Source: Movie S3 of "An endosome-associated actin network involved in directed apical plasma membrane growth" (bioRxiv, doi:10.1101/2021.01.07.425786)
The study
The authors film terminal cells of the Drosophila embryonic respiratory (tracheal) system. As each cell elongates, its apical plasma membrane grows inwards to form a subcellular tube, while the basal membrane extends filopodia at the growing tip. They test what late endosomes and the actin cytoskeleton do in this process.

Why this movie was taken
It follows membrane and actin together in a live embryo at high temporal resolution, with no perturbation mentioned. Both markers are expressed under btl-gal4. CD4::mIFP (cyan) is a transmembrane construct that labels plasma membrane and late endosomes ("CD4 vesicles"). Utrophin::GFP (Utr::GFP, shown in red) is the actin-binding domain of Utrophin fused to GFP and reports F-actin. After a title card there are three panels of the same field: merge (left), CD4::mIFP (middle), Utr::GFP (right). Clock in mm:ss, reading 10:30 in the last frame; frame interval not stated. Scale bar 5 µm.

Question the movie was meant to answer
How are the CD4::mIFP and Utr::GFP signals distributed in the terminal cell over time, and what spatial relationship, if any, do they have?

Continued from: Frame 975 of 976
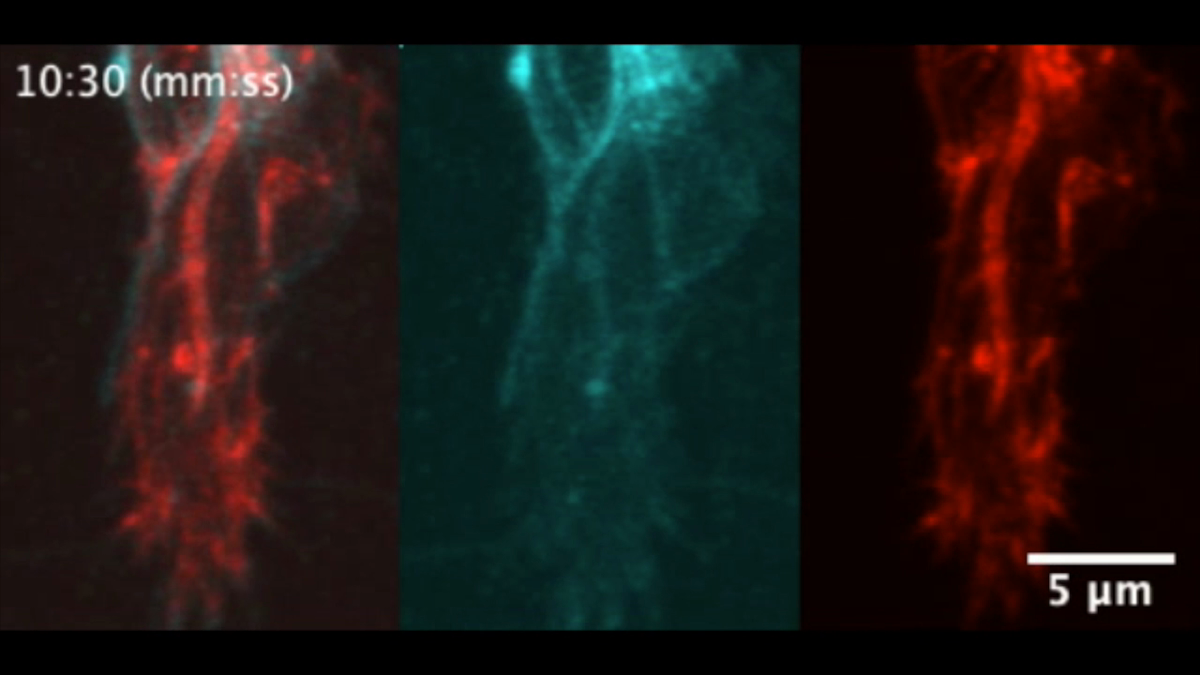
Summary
The terminal cell elongates by expanding two surfaces: basal membrane with filopodia, and apical membrane forming the inner tube. Earlier work implicates late endosomes in supplying and sorting this membrane, with vesicles arising near the tube and moving on balance toward the tip [PMC7429744]. Here the cell is already elongated at 00:00, with F-actin along its flanks and CD4-positive filopodia at its tip.

CD4 spots, probably late endosomes, pause, creep and move both ways, with steps up to about 0.2 µm/s. One gains an F-actin patch by 01:19, moves out of it by 01:27, and the patch disperses by 01:35. Several bodies advance from the rear between 01:35 and 03:11, one crossing a flank F-actin patch at 02:39. A body held at the flank meets a patch by 05:19, loses it by 05:35, and runs tipward from 06:39 to 07:02. It lies drawn out within tip F-actin at 07:34; a weaker CD4 spot, probably the same body, stays there until about 09:58. Another spot gains the densest F-actin focus at 10:22 and runs on to the cable's end by 10:30.

A CD4 line with F-actin, probably the tube, can be followed from the first image. From about 07:00 its actin forms a continuous cable while the surrounding cortex remodels within seconds. The F-actin front retreats by about 2 µm between 03:35 and 06:22 and then advances again. Fusion with either surface is never resolved.

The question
The movie answers this partly. CD4::mIFP marks the cell outline, filopodia, rear membrane, the probable tube and discrete cytoplasmic spots; Utrophin::GFP marks the cortex, some spikes, transient foci and the cable. The relationship is intermittent. F-actin is dense at CD4 spots at 01:19 (frame 239), 02:39, 05:19 (frame 537) and 10:22 (frame 969). In three of these, the spot then moves about 1 µm within 8 s while the actin stays behind, as at 10:30 (frame 975); at 05:19 the patch disperses from a nearly still body. At 02:39 the patch was there before the bright body arrived. At most other times the spots carry ordinary F-actin: in 124 tracked positions, the median was at about the 63rd percentile of the nearby cell, and only 6 exceeded the 90th, no more than chance predicts. The movie thus shows brief meetings, not a lasting coat. Chance overlap, endosome identity and actin's function remain unresolved, without perturbation or a late endosome-specific marker.

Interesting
1. The continuous F-actin cable lasts from about 07:00 to 10:30 while cortical bundles and spikes turn over. It follows a CD4 line, and unperturbed cells in the study's longer movie show the same central line of actin and CD4 as the tube grows. Actin at the luminal membrane is known in these cells [PMC7661041]. I am confident that it persists, and fairly confident that it lines the tube. An apical membrane marker and photobleaching of actin in cable and cortex would test this.

2. A flank CD4 body creeps for minutes, then advances about 2.7 µm between 06:39 and 07:02, without a visible actin focus behind it. The 10:22 body, by contrast, leaves a bright focus. Microtubule transport after release from a tether, and local actin pushes, could both operate. I am moderately confident in the two behaviours, less in the mechanisms. Labelling microtubules, disrupting kinesin or dynein, and blocking endosomal actin assembly while tracking endosomes in three dimensions would test it.

3. Terminal filopodia and the far end of a long CD4 protrusion lack detectable Utrophin::GFP. The protrusion grows at about 0.1 µm/s from 04:15 to 05:26. They may hold few filaments, or filaments the probe binds poorly, and the long protrusion could belong to a neighbouring tracheal cell. Confidence is high for the weak signal, low for the cause. A second actin probe and single-cell labelling would help.

